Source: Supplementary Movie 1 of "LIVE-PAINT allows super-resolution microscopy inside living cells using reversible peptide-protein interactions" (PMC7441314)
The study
The authors image proteins inside living budding yeast (Saccharomyces cerevisiae). The protein of interest carries only a short peptide tag. A separate partner that binds this peptide reversibly is fused to a fluorescent protein and made from a galactose-inducible promoter.

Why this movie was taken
Most experiments in the paper use the green protein mNeonGreen, which has light-switching behaviour of its own. This movie tests a different label, mKO, which is dimmer. Grey shows mKO fluorescence, excited at 561 nm (50 W/cm2) on a TIRF microscope, which lights only about 200 nm nearest the coverslip. Single panel, 400 frames. The tagged protein is not stated for this movie; it is probably the septin Cdc12p, the main test protein. The usual exposure is 50 ms per frame, but no clock is printed. The scale bar is unlabelled; it is probably 1 µm, as in the paper's figures (camera pixel 103 nm).

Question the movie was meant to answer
How does the mKO signal behave over time, and where in the field does it appear?

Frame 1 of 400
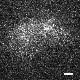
A budding yeast cell has probably been given a septin, Cdc12p, carrying only a short peptide, while a separate binding partner fused to mKO is made from the galactose promoter. Septins assemble into filaments that form a collar at the neck between mother and bud, where they act as a scaffold for cytokinesis and restrict exchange along the membrane. The mKO partner should exist in two pools: free molecules diffusing too fast to register as spots in a 50 ms exposure, and molecules held briefly at the peptide, which can. Because binding is reversible, a bleached label can leave and a fresh one take its place, so the movie can test whether localised signals keep returning as the reservoir bleaches.

At the start, unbleached mKO fills the cell with a grainy haze about 7 µm across if the bar is 1 µm, long enough for a mother with a large bud, though no cell outline is visible. The label is most concentrated in a small patch between a broader and a narrower region of haze, where a neck could lie. That patch may be septin-bound label, but with mKO this dim, one frame cannot separate binding from chance clustering or noise, nor show any exchange.

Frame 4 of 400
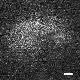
The free mKO-labelled partner still dominates: the haze keeps the same two-lobed footprint with little obvious loss, so most of the reservoir has survived these first exposures, about 150 ms at the usual frame rate. Its grain is redrawn in every frame, partly from photon and camera noise. Diffusion probably contributes too, since a free protein of this size in yeast cytoplasm could cover about a micrometre in 50 ms.

The concentrated patch between the lobes does not persist as a fixed spot. By now the brightest label lies along the edge of the broader lobe, so my suggestion that the first patch was septin-bound is weakened. A single label could have unbound or bleached, but a septin collar with many peptides should keep collecting signal at one place, and no such site stands out yet. Bound molecules may simply be hidden beneath the free pool until bleaching thins it.

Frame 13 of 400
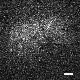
The free mKO partner still fills both lobes, and about half a second of further exposure has bleached it only slightly, if at all: the haze stands out a little less from the background, a difference close to frame-to-frame flicker. Most label is therefore probably still unbound and moving, with no steady septin collar showing above it.

The region between the lobes deserves another look. A spot appears there at frame 5, is mostly lost from 6 to 9, and then label is held again over successive frames, weakly at 11, as the brightest spot in the cell at 12 and still at 13, within about 0.2 µm. Labels binding in turn to septin at a neck would produce such a repeat, so my doubt about this region was too strong. The neck is not the only place that retains label, though. A patch along the edge of the broader lobe stays from frame 3 to frame 8, about 250 ms at the usual rate, before it goes, and the narrower lobe gives the brightest flash of the interval, almost confined to frame 6. Continued returns to the junction as the free pool fades would favour binding; scattered flashes would not.

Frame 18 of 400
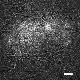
MKO labels now appear to be held at one site between the two lobes, as expected if the partner is binding peptide on septins at a bud neck. The site dips at frame 14, brightens by 15, then stands out as a compact patch in frames 16, 17 and 18, staying within about 0.2 µm of the spot seen at frames 11 to 13. A run of strong frames lasting roughly 150 ms at the usual rate is far longer than a freely diffusing partner would stay in so small a region, and chance clustering or noise should not persist there.

The patch is about 0.5 µm across, wider than one stationary molecule should look, so several labels may be bound close together, though noise blurs its edge. A small mKO aggregate could look the same. Label also gathers at the end of the broader lobe farthest from the junction at frames 17 and 18, so brief retention is possible elsewhere. The free pool still fills both lobes without clear loss, so bleaching need not explain why the site emerged; more labels may simply have been bound at once.

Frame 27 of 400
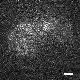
The site between the two lobes goes on holding mKO label, as a septin collar displaying many peptides should. The label stands out there at frames 18 and 19, weakens to a small spot by frame 23, is barely distinct at 24, then is concentrated again at 25 and 27, within about 0.3 µm of where it was. This return to one place over roughly 450 ms is what I asked for earlier, and strengthens the case for a fixed binding site.

The dip and recovery fit a few labels leaving or bleaching and others binding from the free pool, which still fills both lobes without clear loss. They do not prove exchange: mKO might blink, and with so few photons a one-frame dip could be noise. A stable aggregate should fade as it bleaches rather than recover, but this interval is too short to exclude one.

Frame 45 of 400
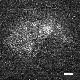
The site between the two lobes loses and regains mKO label, as expected if the partner keeps binding and leaving peptides on septins at a bud neck. Label is concentrated there at frames 30 and 33, less so at 36, indistinct from the haze at 39, and partly back at 42. By frame 45 it is a strong patch nearly 1 µm across, within about 0.4 µm of its earlier position. A bud neck is about that wide, so labels may now be spread along more of the collar, though noise could widen it.

A steadily bleaching aggregate should not recover like this, so that explanation weakens. One moving in and out of the thin illuminated layer still could, as could blinking. Not every cluster marks the neck: a strong one in the narrower lobe at frame 33 is much weaker by 34, perhaps a slow-moving or transiently held label, and label gathers near the edge of the broader lobe at 43 and 45. The free pool still fills both lobes but is now about a tenth dimmer than at the start, so slow bleaching has probably begun.

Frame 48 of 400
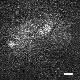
The bud-neck site, if that is what it is, keeps mKO label throughout this interval: a concentration remains between the lobes in all three frames, about 150 ms at the usual rate. Its outline changes each time, compact at frame 46 and more drawn out at 47 and 48, which could reflect different peptides being occupied along a septin collar, though photon noise alone could reshape it.

A second concentration appears at the end of the broader lobe farthest from the neck. It is modest at frame 47 and by 48 is the brightest spot in the cell, within about 0.2 µm, so one-frame noise is unlikely. Label gathered within about 0.5 µm of here once before, at frames 17 and 18, so something at this end may hold label occasionally: tagged septin outside the collar, perhaps a remnant at an earlier division site, or a small aggregate entering the illuminated layer. Its return or loss will matter, because brief retention is evidently not unique to the neck. The free pool remains about a tenth dimmer than at the start.

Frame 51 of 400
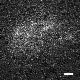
The two places holding mKO label now behave differently, as they should if only the neck carries many peptides. Between the lobes, the strong patch of frame 48 is indistinct from the haze at 49. A small spot is back at 50, and a modest, drawn-out concentration at 51, within about 0.2 µm of where it was. Loss and regain within about 150 ms at the usual rate fits labels leaving or bleaching and others binding, though blinking or a one-frame noise dip could do the same.

At the far end of the broader lobe, the label weakens at 49 and is gone at 50 and 51. It lasted only about three frames, and the earlier gathering near there, around frames 17 and 18, was also short. That looks more like occasional brief retention, or a small aggregate leaving the illuminated layer, than a septin structure with many peptides. The free pool still fills both lobes, though it is more than a tenth dimmer than at the start, so a lack of label probably does not explain either loss.

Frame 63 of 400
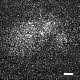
The site between the lobes keeps holding mKO label through almost the whole interval, about 600 ms at the usual rate, as a septin collar with many peptides at a bud neck should. The label is compact at frame 53, strongest at 55, smaller at 57 and modest at 61. A second spot about 0.7 µm away, on the broader-lobe side, joins it at 57 and 59, and by 63 label lies at two points in a line crossing the junction obliquely. Nothing diffusing freely would stay so confined, so retention there is now well supported. Shifting occupancy of peptides along the collar could explain the changing shape, but photon noise and blinking could too.

Label also gathers briefly elsewhere: within the broader lobe at frames 57 and 59 but not at 61, and in the narrower lobe at 53, 57 and 63. The neck is therefore distinguished by repeated return rather than by exclusive brightness. The free pool still fills both lobes but has dimmed by about a fifth in the broader one, so these returns already draw on a bleaching reservoir.

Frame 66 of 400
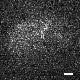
The site between the lobes keeps holding mKO label, though unevenly, as septins displaying many peptides at a bud neck should. Label is compact at frame 64, barely above the haze at 65, then strong at 66 as two adjoining streaks that together run nearly 2 µm across the cell between the lobes. A septin collar seen side-on would lie crosswise like this, and two points in a similar line were occupied at 63, but 2 µm is longer than a typical neck. The streaks may therefore include unbound label and noise, and should not be read as filaments, which are too fine to resolve here.

In the narrower lobe, the label at 63 is reduced to a few spots at 64, is indistinct at 65 and only faint at 66, so retention there is again weaker than at the neck. The free pool remains about a fifth dimmer than at the start in the broader lobe, a loss now beyond flicker and probably due to bleaching.

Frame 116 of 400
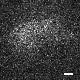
The site between the lobes again catches mKO label, now repeatedly along one crosswise line, as a septin collar seen side-on should. Label lies at one end of the line at frames 83, 108 and 116 and at the other, about 0.8 µm away, weakly at 91 and strongly from 99 to 101, with fainter label extending along it at 83 and 99. At frame 74 only a weak spot is present, farther along the line. I was cautious about the alignment at frame 66; its return makes it more likely to be real. Different peptides along the collar were probably occupied at different moments.

In the narrower lobe, label appears at 74, again at 91, and at 99 more brightly than at the neck, about 0.6 µm farther from it than at 74, then weakens at 100 and is gone by 101. Repeated capture is therefore less exclusive to the neck than I said, but its scattered positions suit a slowly moving aggregate or several brief events better than one fixed structure. The free pool changes little during these 2.5 s but stays about a fifth below its starting level in the broader lobe, so the dimming at 66 was not just flicker.

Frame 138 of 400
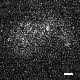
The bud-neck site, if that is what it is, first shifts and then strongly renews its mKO label, as reversible binding to septin peptides would allow. The patch of frame 116 gives way to haze until about frame 128, while weak label comes and goes about 0.7 µm away at the other end of the crosswise line, as at 123. From frame 129 label builds at the first point and is then present in every frame through 138, strongest from 131 to 135, within about 0.2 µm. Its brightness fluctuates but never falls to the haze, so this is one sustained period of retention, about 500 ms at the usual rate. One or more molecules may have stayed bound, or overlapping arrivals and departures may have kept the place occupied; blinking could add to the fluctuation.

A second spot at 131, about 0.8 µm away, lies at the other end of the same line and is gone by 134. The narrower lobe has only brief spots, including a strong small patch at 138. The free pool is now about a quarter dimmer than at the start, which probably helps bound label stand out.

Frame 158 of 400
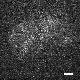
The bud-neck site, if that is what it is, loses its mKO label abruptly and then begins to regain it, as happens when bound labels leave or bleach before others replace them. The strong patch of frame 138 persists through 141, ending about 650 ms of retention, and is gone one frame later. A loss this quick suggests few labels were bound, whether they unbound, bleached or went dark. From 142 to 152, about 550 ms at the usual rate, no strong patch forms anywhere along the crosswise line; faint spots at 145, 150 and 151 lie at its broader-lobe end. A spot returns at 153 and brightens at 154, then weaker label recurs at 156 and 157, within about 0.5 µm.

Free partner still fills both lobes, about 70% as bright as at the start, so supply alone probably does not explain the gap. A collar with many accessible peptides should seldom empty, so perhaps few labels bind at once; an aggregate leaving the illuminated layer also remains possible. In the narrower lobe, label is strong at 150 and 151, gone by 152 and modest at 158, so brief retention is again not unique to the neck.

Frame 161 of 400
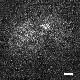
The site between the lobes takes up mKO label again, strengthening the weaker returns seen from frame 153, so the label-binding place outlasted its quiet spell, as a septin collar at a bud neck should. Retention builds over successive frames: faint streaks at frame 159, a small bright spot at 160, then by 161 a strong patch nearly 1 µm across, all within about 0.7 µm along the crosswise line. Several partners probably bound within about 100 ms at the usual rate. Fresh label from the free pool, which still fills both lobes, is the simplest source, but recovery from a dark state or an aggregate re-entering the illuminated layer would look similar. The patch is too irregular to show how peptides are arranged along the collar.

In the narrower lobe, the concentration at 158 is no longer distinct at 159 to 161, so retention there was again brief. The preceding gap now looks more like low occupancy than permanent loss of the neck site.

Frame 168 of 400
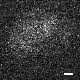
The site between the lobes loses and regains mKO label twice within a few frames, consistent with labels leaving or bleaching and others binding septin at a bud neck. The patch is still strong at frame 162, reduced to a weak streak by 163, and strong again at 164, within about 0.3 µm. It fades at 165, is indistinct at 166, and 167 shows only small spots. By 168 a row of spots about 1.2 µm long runs roughly crosswise between the lobes, one end within about 0.1 µm of the lost patch.

The row resembles the crosswise line described earlier, so several peptides along a collar may be occupied together, but one frame in this grain cannot prove it. Blinking could also give this sequence, especially the one-frame dip at 163. A modest cluster in the broader lobe at 166 is gone by 167, probably brief retention or noise. Free partner still fills both lobes at about 70% of its starting level, so loss of the reservoir is unlikely to explain so quick a dip.

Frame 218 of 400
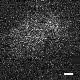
The putative bud-neck site holds mKO label at several points along one crosswise line, as reversible binding along a septin collar would allow. A strong patch at frame 170 lies where label gathered at the start and is soon lost. From 190 to 207, about 900 ms at the usual rate, label stays about 0.7 µm away at the broader-lobe end of the line, weakening between 194 and 199 without disappearing and strongest at 201; by 208 it is gone. At 201 and 203 another spot is bright at the opposite end, about 1.3 µm away, so two points are occupied together. That opposite end is lit repeatedly between about 184 and 214 and is only weak at 218.

The two ends behave independently, as separate groups of peptides should and a single aggregate cannot, though two clusters or blinking molecules could. A cluster in the broader lobe at 176 is gone by 193. Free partner has fallen to about two thirds of its starting level, so the long retention was fed by, or outlasted, a clearly bleaching pool.

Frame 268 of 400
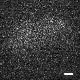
The mKO partner is captured most strongly yet at one end of the crosswise line between the lobes, as tagged septin with accessible peptides would allow. After about 600 ms with no strong patch on the line, a compact patch appears at frame 229 and stays within about 0.2 µm through 235, fading at 236 and 237 and gone by 238: roughly 450 ms of retention at the usual rate. Its peak at 233 and 234 is brighter than any earlier patch, although the free pool has dimmed to little more than half its starting level. Several labels may have been bound together and left or bleached over a few frames; an aggregate passing through the illuminated layer could look similar.

This end lies about 0.6 µm from the place occupied in the first frames and was lit at 201 and 213, so it is more likely part of the same junction structure than a new site in the narrower lobe. The line is then mostly quiet: label returns modestly near the same end at 251 and weakly at 268, with a small spot near its broader-lobe end at 226 and 260. The narrower lobe itself shows no comparable patch.

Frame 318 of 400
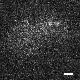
One end of the crosswise line remains the main place where mKO partner is retained, now repeatedly but briefly over about 2.5 s at the usual rate. Label returns there at frame 273, is strong and compact by 276, and is weak by 285. It is back at 286, again about 0.4 µm from the 276 patch at 293 and 294, is lost by 301, and flashes at 309. By 318 two patches lie about 0.7 µm apart, one on the line and the other toward the narrower lobe.

This spread suits labels binding different peptides across a septin structure about a micrometre long better than one stationary aggregate, though several mobile clusters or blinking remain possible. The middle of the line, where label gathered in the first frames, shows only brief weak label, and its broader-lobe end has no clear patch. Occupancy has therefore shifted along the junction, by about 0.6 µm, rather than moved to a different part of the cell. Free partner still fills both lobes at about half its starting level, little changed from the preceding interval, so late captures can still draw on unbleached label.

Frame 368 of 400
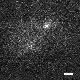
The mKO partner returns to the place where it first gathered, after several seconds in which little was held there, as a fixed septin structure with still-accessible peptides would allow. The two patches of frame 318 are reduced to faint spots by 326. Label then builds near the middle of the crosswise line from about 339, is bright there from 346 to 355, about 500 ms at the usual rate, is lost at 356, and recurs from 361 to a strong compact patch at 368. Its centre is within about 0.2 µm of the site seen at frames 16 to 18. A free-moving aggregate should not come back so precisely, so one structure at the junction explains both periods best, though dark labels recovering in place could contribute.

The broader lobe also collects label near its edge, at 343 to 345, at 354 to 358 with a strong peak at 357, and at 367 and 368, mostly within about 0.5 µm and close to where label gathered at 43 and 45. A second holding site is therefore likely; its identity is unknown. Free partner still fills both lobes at about half its starting level, so these captures draw on a substantially bleached pool.

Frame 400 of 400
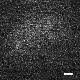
The mKO partner keeps being caught at the first-noticed site between the lobes until close to the end, as reversible binding to a fixed septin structure would allow. After the strong patch of frame 368, label is still there at 372, bright at 375, compact again at 378 and 379, and present at 381 and 382, then absent at 383. Through 400 it shows at most weak label, as at 395. The clear returns lie within about 0.2 µm, so a drifting aggregate is unlikely, though blinking or a cluster re-entering the illuminated layer remains possible.

Near the broader lobe's edge, label appears at 381 and is held from 384 to 389, about 300 ms at the usual rate, within about 0.3 µm of its places at 357 and 368, so this second site is better supported. A small cluster at 400 lies over 1 µm away and is probably a separate event.

Free partner fills both lobes to the end, after about 20 s, but at about half its starting level. Label therefore kept returning while much of the pool bleached, as replacement predicts. Single exchanges are still inferred rather than shown, since dark-state recovery could also relight bound labels.

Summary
The yeast cell probably carries peptide-tagged septin Cdc12p and makes a separate mKO-fused partner that binds the peptide reversibly. Free partner should diffuse too fast to form spots, while bound partner should remain long enough to register.

Grainy mKO haze fills a two-lobed region, probably mother and bud, throughout about 20 s at the usual 50 ms per frame. It falls to about half its starting level, mostly by frame 240, then levels off. Label gathers repeatedly along one line, about 1.3 µm between its outermost bright points, that crosses the junction between the lobes obliquely, as a septin collar at a bud neck might. Three points on it are occupied at different times: the middle (frames 11-19, 43-48, 129-141, 346-382), the broader-lobe end (99-101, 190-207) and the opposite end (201, 213, 229-237, 276). Reversible binding fits these returns, but blinking, clusters moving through the illuminated layer and noise remain possible for single events.

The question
The movie answers this well for place and duration, only partly for mechanism. mKO gives a dim, slowly bleaching haze across both lobes, with concentrations lasting from one frame to nearly a second. The longest (129-141, 190-207, 229-237, 346-355) last about 450 to 900 ms, and some end within a frame or two. They recur mainly along the junction throughout the movie, while equal areas inside the broader lobe almost never show such patches. Briefer patches occur in the narrower lobe, mostly in the first half (6, 33, 99, 150), at the far end of the broader lobe (48), and late near the broader lobe's edge (343-345, 354-358, 384-389). Recurrence supports localised retention, probably at septin, and suggests that such behaviour does not require mNeonGreen's own light-switching. The study's companion mOrange movie looks similar: a bleaching haze in two lobes and label concentrated along a structure at their junction.

Individual binding, unbinding and replacement are not resolved. mKO may blink too, and neither a cell outline nor an untagged control is shown.

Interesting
1. The most occupied point shifts about 0.6 µm along the junction line, from its middle to one end at about 9-17 s, then returns within about 0.2 µm of where it began. This could reflect chance occupancy of different peptides on one structure, slow blinking, or small tilts that bring different parts of the collar into the thin illuminated layer. Confidence in the shift is high; in its cause, low. A spectrally distinct, directly fused septin imaged together with mKO would show whether the collar itself moves.

2. Long retention ends abruptly: label held from frame 129 to 141 is gone at 142, and the line then stays without a strong patch for about 550 ms. Few labels may be bound at once, and they may unbind, bleach or go dark. Confidence in the gap is high; in any one cause, low. Varying laser power would change bleaching and light-driven blinking but not unbinding, and weaker- or tighter-binding peptides would change unbinding alone.

3. Capture continues after half the free pool has gone, and the brightest patch (233-234) comes when the pool is already near that level. Unbleached partner may diffuse into the thin TIRF layer from deeper in the cell and replace lost label, or bound labels may recover from a dark state. Some of the final steady haze may be autofluorescence. Confidence in the loss and the continued returns is high; in replenishment, moderate. Measuring recovery after a dark pause or whole-cell bleaching, and imaging cells without mKO, would separate these; new synthesis is probably too slow to matter here.

